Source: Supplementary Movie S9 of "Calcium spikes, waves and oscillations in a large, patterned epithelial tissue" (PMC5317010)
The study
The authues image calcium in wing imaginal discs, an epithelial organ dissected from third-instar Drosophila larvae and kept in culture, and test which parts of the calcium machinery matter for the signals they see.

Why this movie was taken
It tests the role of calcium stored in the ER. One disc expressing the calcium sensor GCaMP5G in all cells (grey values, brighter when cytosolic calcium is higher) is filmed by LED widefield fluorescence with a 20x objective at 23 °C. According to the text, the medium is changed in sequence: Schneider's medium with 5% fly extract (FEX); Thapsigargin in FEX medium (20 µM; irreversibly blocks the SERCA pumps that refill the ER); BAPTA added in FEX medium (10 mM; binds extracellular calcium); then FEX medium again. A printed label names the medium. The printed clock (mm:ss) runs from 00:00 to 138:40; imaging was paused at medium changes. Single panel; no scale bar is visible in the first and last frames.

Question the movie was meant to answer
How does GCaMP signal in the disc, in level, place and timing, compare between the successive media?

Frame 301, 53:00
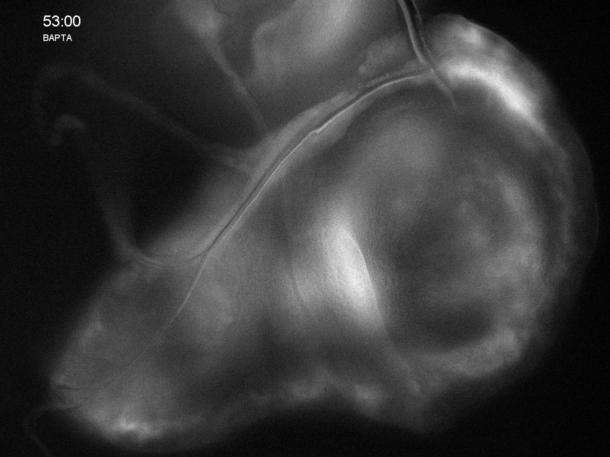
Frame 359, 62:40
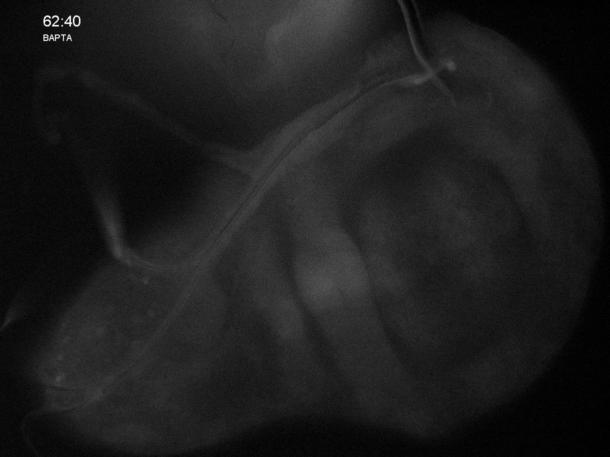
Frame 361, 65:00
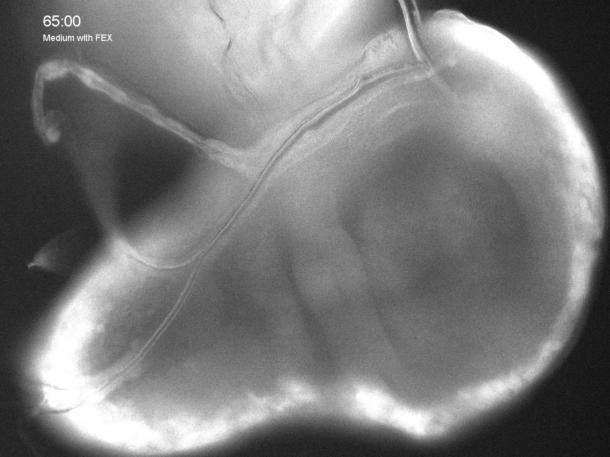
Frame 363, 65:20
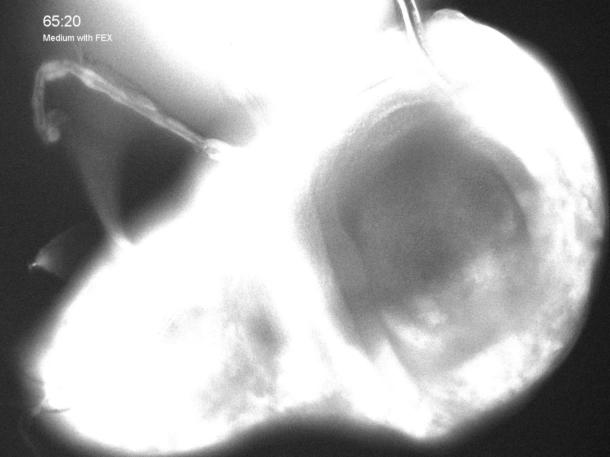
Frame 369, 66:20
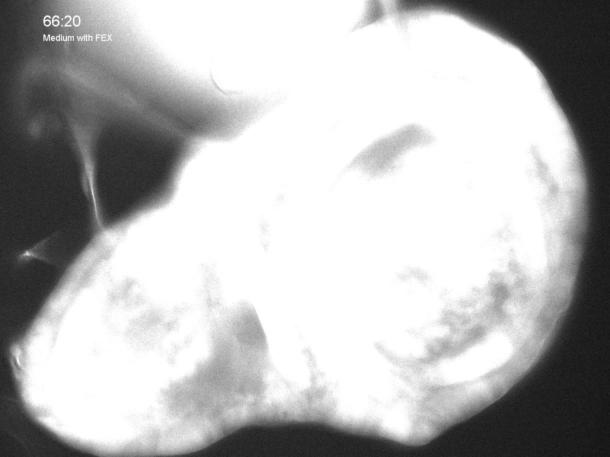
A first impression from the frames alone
The pouch and its hinge fold stay out of the calcium flood as one bounded domain, then saturate within about 20 seconds. Seen: at 65:20 the notum, outer hinge and neighbouring tissue are saturated, while pouch plus adjacent fold form a dim domain with a fairly sharp edge, invaded only on the ventral side opposite the trachea. By the next clock step the centre is saturated, and it exceeds the outer pouch where the first groups lit. Simple inward diffusion would predict a graded edge and the centre last and lowest. Inference: the domain may be delayed by a physical access barrier such as the peripodial layer or closed folds, or by weak gap-junction coupling at its border, followed by near-simultaneous opening of entry.

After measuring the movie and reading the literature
Wing pouch is last to flood with calcium
In one drug-treated fly wing disc, calcium signal returning after calcium was given back closed in from the rim and reached the central pouch and a neighbouring fold last, and a partly matching region had also lagged earlier when the drug was added; the cause is untested.

The tests that would show why the pouch lags (a tracer, an opened peripodial layer, reduced coupling) are not in these files. What follows is one disc, one calcium re-addition and one Thapsigargin exposure.

When calcium-containing medium returns to a disc whose ER pumps were blocked, cytosolic calcium rises everywhere, but not all at once. At 65:20 notum and outer hinge are saturated while the pouch and the fold beside it read about 113-138 of 255; one 20-second step later these are saturated too. The disc did not move between those frames, and the same area is not simply dark tissue: its overlap with the dimmest area of four earlier frames is at or below chance. The delay is real.

The stronger claims do not hold. One step earlier the rise is graded from the rim inward, with hinge and notum still low, so the 'bounded domain' is the last remnant of an outside-in fill. Even on its four sharpest rays the edge is 1.5-2.4 times wider than the disc outline. A centre brighter than the outer pouch proves little: the centre is clipped, and the ventral rim was already dimmer in fly extract and BAPTA.

The most useful comparison is within the movie. After Thapsigargin, with external calcium present, a pouch-centred area lags, median half-rise 200 s against 60 s elsewhere. Its best overlap with the later domain is 0.57 against 0.18 by chance, and it is invaded from the same lower-right side. The match is partial: overlap is brief, rank correlation is only -0.25, the hinge strip is brighter than the pouch, and the notum centre lags too. A delay set by disc anatomy, rather than by calcium return alone, is the simplest reading; slower access beneath the peripodial layer and in folds is inference.

Near-simultaneous opening of entry is not required. A front of at least about 4.5 um/s (estimated scale) would fill the remainder between frames, slower than the 15-18 um/s the authors measured for pouch waves. Weak coupling at the pouch border is a fair rival, because the paper reports ordinary waves stopping at hinge folds, and Movie S4 agrees for the one wave measured.

The paper plots this sequence as point traces, not maps (Fig. 3B, Fig. S4). Keyword reading of three other papers found no such map, and searches were limited. The remaining novelty is small: expected store-operated entry reaching a covered, folded tissue last.

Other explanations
1. Weak gap-junction coupling at the pouch border, so the pouch fills mainly across its ventral side (about 25%). For: the paper reports waves do not cross dorsal/ventral hinge folds but pass anterior/posterior; in S4, during 1 wave, pouch changes 1.43x, dorsal hinge 1.07x, gap 1.08x (the notum point changes 1.26x late, from a separate or peripodial signal). Against: here cells can take up calcium themselves, and the 363 dorsal edge lies outside the zone active in FEX waves and includes the hinge fold (by eye).
2. Lower pouch store-operated entry or slower store loss, cell-autonomous (about 15%). For: Thapsigargin lag with calcium present. Against: moving front, rapid saturation.
3. Optical/display artefact alone: saturation, thickness, variegated driver (about 5%). For: clipping, offset jumps, authors' note on variegation. Against: registered, dynamic front; static overlap at or below chance. It does suffice for 'centre brighter than rim'.

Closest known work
Nearest: PMC5317010 (source; opened). Same: this disc and sequence, and the finding that pouch waves stop at hinge folds. Left as new: only the spatial order of the Thapsigargin and re-addition rises, in 1 disc.
PMC4980486 (2016; opened by keyword): slow wing-disc waves needing IP3R and the ER pump; thapsigargin matched only in the reference list. PMC8601605 (2021; opened by keyword): pouch spike-to-wave model that ignores plasma-membrane calcium flux. PMC5256874 (Inx2, follicle cells; opened by keyword): no thapsigargin or calcium-free passage matched. A large rise on calcium re-addition after store depletion is textbook store-operated entry (established knowledge; PMC5735122, PMC3082561 seen as search openings only).

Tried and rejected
Static darkness of the pouch: rejected, overlap at or below chance in 4 of 4 control frames. Drift: under 1 px in 361-365. Sharp boundary: rejected, 4 of 4 sharpest rays 1.5-2.4 times wider than the outline. Rank correlation of Thapsigargin half-rise with frame 363: weak (-0.25; -0.51 with frame 361), partly from clipping and the differing notum; it counts against an exact match. Static brightness does correlate with 363 over the whole disc (0.43 for frame 261, 0.36 for BAPTA), so brightness contributes outside the dim-domain test. S4, S8, S10 as re-addition tests: treatment absent. Identity with FEX wave domains: contours do not coincide fully, judged by eye.

